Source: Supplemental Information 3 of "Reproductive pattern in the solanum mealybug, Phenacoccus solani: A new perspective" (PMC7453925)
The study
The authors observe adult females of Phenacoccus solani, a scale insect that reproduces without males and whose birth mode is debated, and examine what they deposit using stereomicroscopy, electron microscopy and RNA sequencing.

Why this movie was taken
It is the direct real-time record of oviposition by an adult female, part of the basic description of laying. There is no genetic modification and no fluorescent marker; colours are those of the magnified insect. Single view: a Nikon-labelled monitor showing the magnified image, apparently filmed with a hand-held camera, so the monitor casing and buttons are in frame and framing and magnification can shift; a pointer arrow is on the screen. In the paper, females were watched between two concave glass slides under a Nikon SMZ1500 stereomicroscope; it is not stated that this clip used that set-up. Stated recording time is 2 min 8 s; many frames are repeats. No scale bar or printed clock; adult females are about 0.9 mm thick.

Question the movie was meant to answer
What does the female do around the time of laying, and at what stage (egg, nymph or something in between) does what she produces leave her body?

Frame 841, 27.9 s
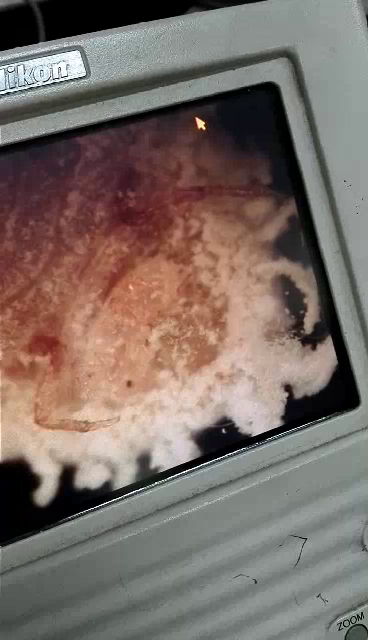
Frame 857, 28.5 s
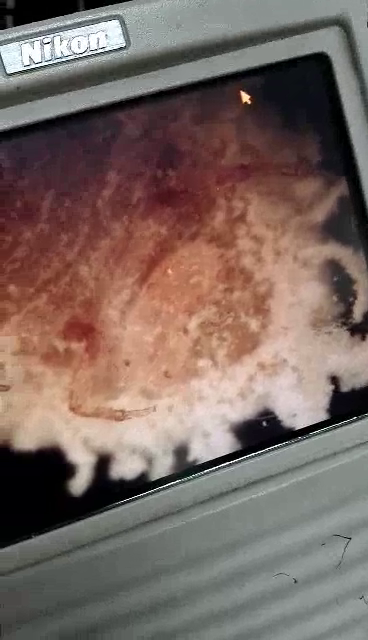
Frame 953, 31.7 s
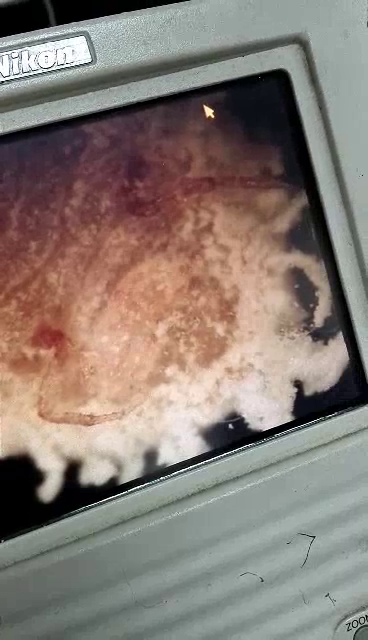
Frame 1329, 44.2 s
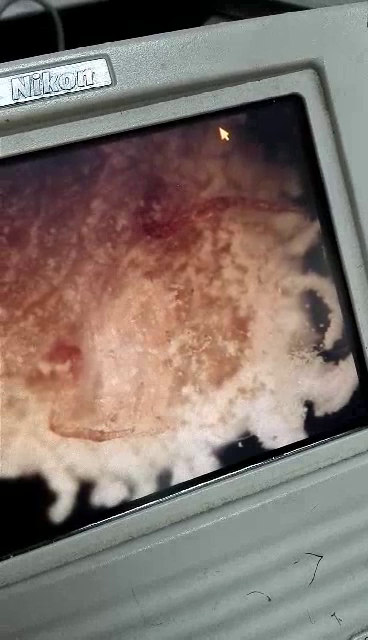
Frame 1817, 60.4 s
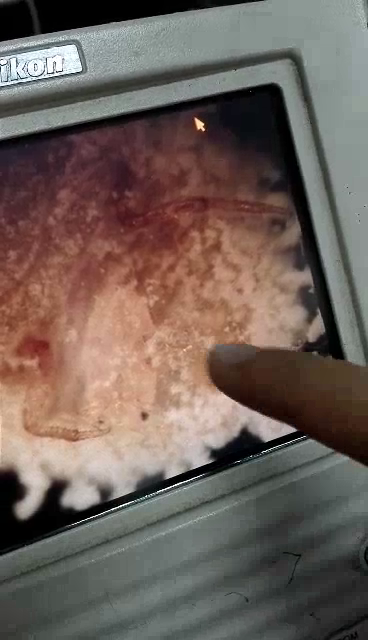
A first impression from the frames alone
The eyed young may already be outside the vulva when filming starts, so its advance may be an exit from beneath the mother. Seen: from about 25.6 to 31.7 s the oval already shows a rounded, shadow-edged headward end as well as its eyed outer end. Both ends then move outward past the nearer leg by roughly similar amounts, and the visible length hardly changes. A body emerging through an opening would be expected to show more and more length. The route runs from between the legs toward the body margin beside the nearer leg, while the brownish patch lies closer to the tail tip. Known: the mealybug vulva lies near the abdominal tip. Inference: this young was probably delivered before or at the start of the clip, and the movie shows a newborn shifting, and perhaps unwrapping, under its mother. This differs from the notes, which read the advance as delivery. A body seen through translucent maternal wall remains possible.

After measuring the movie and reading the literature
First young is probably already born when filming starts
In this one mealybug "egg-laying" video (1 clip, 1 mother), the pale eyed young that moves outward does not lengthen as a body leaving an opening should, and it shows an antenna by the end, so it is best read as an already laid, hatching or hatched crawler, while a second eyed egg near her tail fits the laying time the authors give.

Is the pale, eyed young between the mother's hind legs being born in this clip, or is it already out? The direct tests, seeing the vulva, lifting the young, or filming from before it appears, cannot be run here. What follows rests on movement and stage in one young of one mother.

I removed hand-held motion by aligning frames on the monitor casing and followed the eyes and the inner end in 21 frames from 11 to 127 s. A body leaving an opening should show more and more of itself while its inner boundary stays put. Here no later frame is longer than the first: about 140 px early, 125 px in the middle, 132 px late. An edge finder without hand seeding gives 142, 129 and 133 px, and it recognised an artificially hidden 30 or 60 px in 21 of 21 frames. Over the whole clip the head moves 56 px toward the margin and the inner end 52 px, beyond the mother's own drift of about 12 px.

Some measurements pull the other way. The two ends do not keep pace at every moment (20 against 9 px, then 17 against 27, then 19 against 15), and length regains about 7 px after 62 s. The body also pivots about 40 degrees, so tipping may explain the mid-clip dip. In the reader's own 25.6-31.7 s window the shift is too small to judge; the whole clip carries the finding. Only the head end passes the nearer leg.

Late on, the young shows an antenna over the marginal wax. The paper places antennae and feet about 20 minutes after laying, so I infer, without having seen it, that it was laid well before filming. Whether it crawls or is shifted by the mother is untested.

What is being laid may be a second oval in the brownish patch near the tail, with bright lines from about 60 s and an eyespot from about 101 s, resembling the eggs of Figs. 3B and 4. The legend times egg production at 1'30"-2'08". I could not measure this egg emerging, and its eyespot appears just after refocusing.

The finding holds for this young but is ordinary. The paper says nymphs crawl away from beneath the mother and pictures a hatched sibling beside a newly laid egg. What remains is a caution for viewers: the conspicuous eyed young is probably not the birth.

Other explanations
(1) The advance is delivery through the vulva (about 5%): predicts steady lengthening and a fixed inner boundary. Against: no net lengthening; inner end moves 52 px marginward. For: a 7 px regain after 62 s, far less than the head's travel.
(2) Still inside and seen through translucent maternal wall at first, then born during the clip (about 6%): for, early soft focus and no early legs; against, outline covers the edge of the patch from 11 s and no opening is seen to be crossed, but the vulva is out of view, so this is not excluded.
(3) Already laid, but shifted passively by the mother's abdomen (about 15%; compatible with the headline claim, not with 'creeping'): abdominal tip and wax do move; the leg-base spot moves only about 19 px while each end moves about 70-77 px and the body swings 40 degrees.
(4) Camera or scale artefact (under 2%): casing registration and eye gap stable to about 4%.
(5) Growth hidden by tilt (about 2%): eye gap tests mainly the transverse scale, so foreshortening along the long axis by tipping is not fully tested; it could explain the dip at 62-90 s.

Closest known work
PMC7453925 (opened in full; the source) is the nearest: the same event, hatched crawlers leaving from beneath a mother that is still laying, with 19-32 min hatching times. Left over as new: only the assignment of the video's first young as a departing sibling and its measured turn, in 1 animal. PMC3016965 (opened, passages): Phenacoccus solenopsis, 96.5% of offspring counted as crawlers, 3.5% as eggs, egg incubation 68.5 +/- 33 min; same difficulty, no birth followed on video in the passages read. PMC8354988 (opened, passages): review of ovoviviparity in mealybugs including Phenacoccus; general frame. PMC4015398 (opened, passages): P. solenopsis reproduction; nothing on movement under the mother in the passages read.

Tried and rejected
SIFT was unavailable; ORB on the casing worked. My first draft said length never rises; that was wrong, it regains about 7 px after 62 s. It also quoted equal movement of both ends without saying that they differ phase by phase. The first edge check was seeded by hand marks, so an unseeded one with a blanking control was added; hand marks were still made by one observer, not blind. The blanking is synthetic, not a filmed birth. The second oval's length could not be measured, its tail pole merging with the patch, so it is no positive control. Its eyespot at about 101 s is not a birth time, since camera and focus changed at 95-99 s. Whether the pale cap on the first young is shed shell or waxy abdomen is undecided. Eight literature searches (28 list the results) are limited and showed no other filmed mealybug birth.

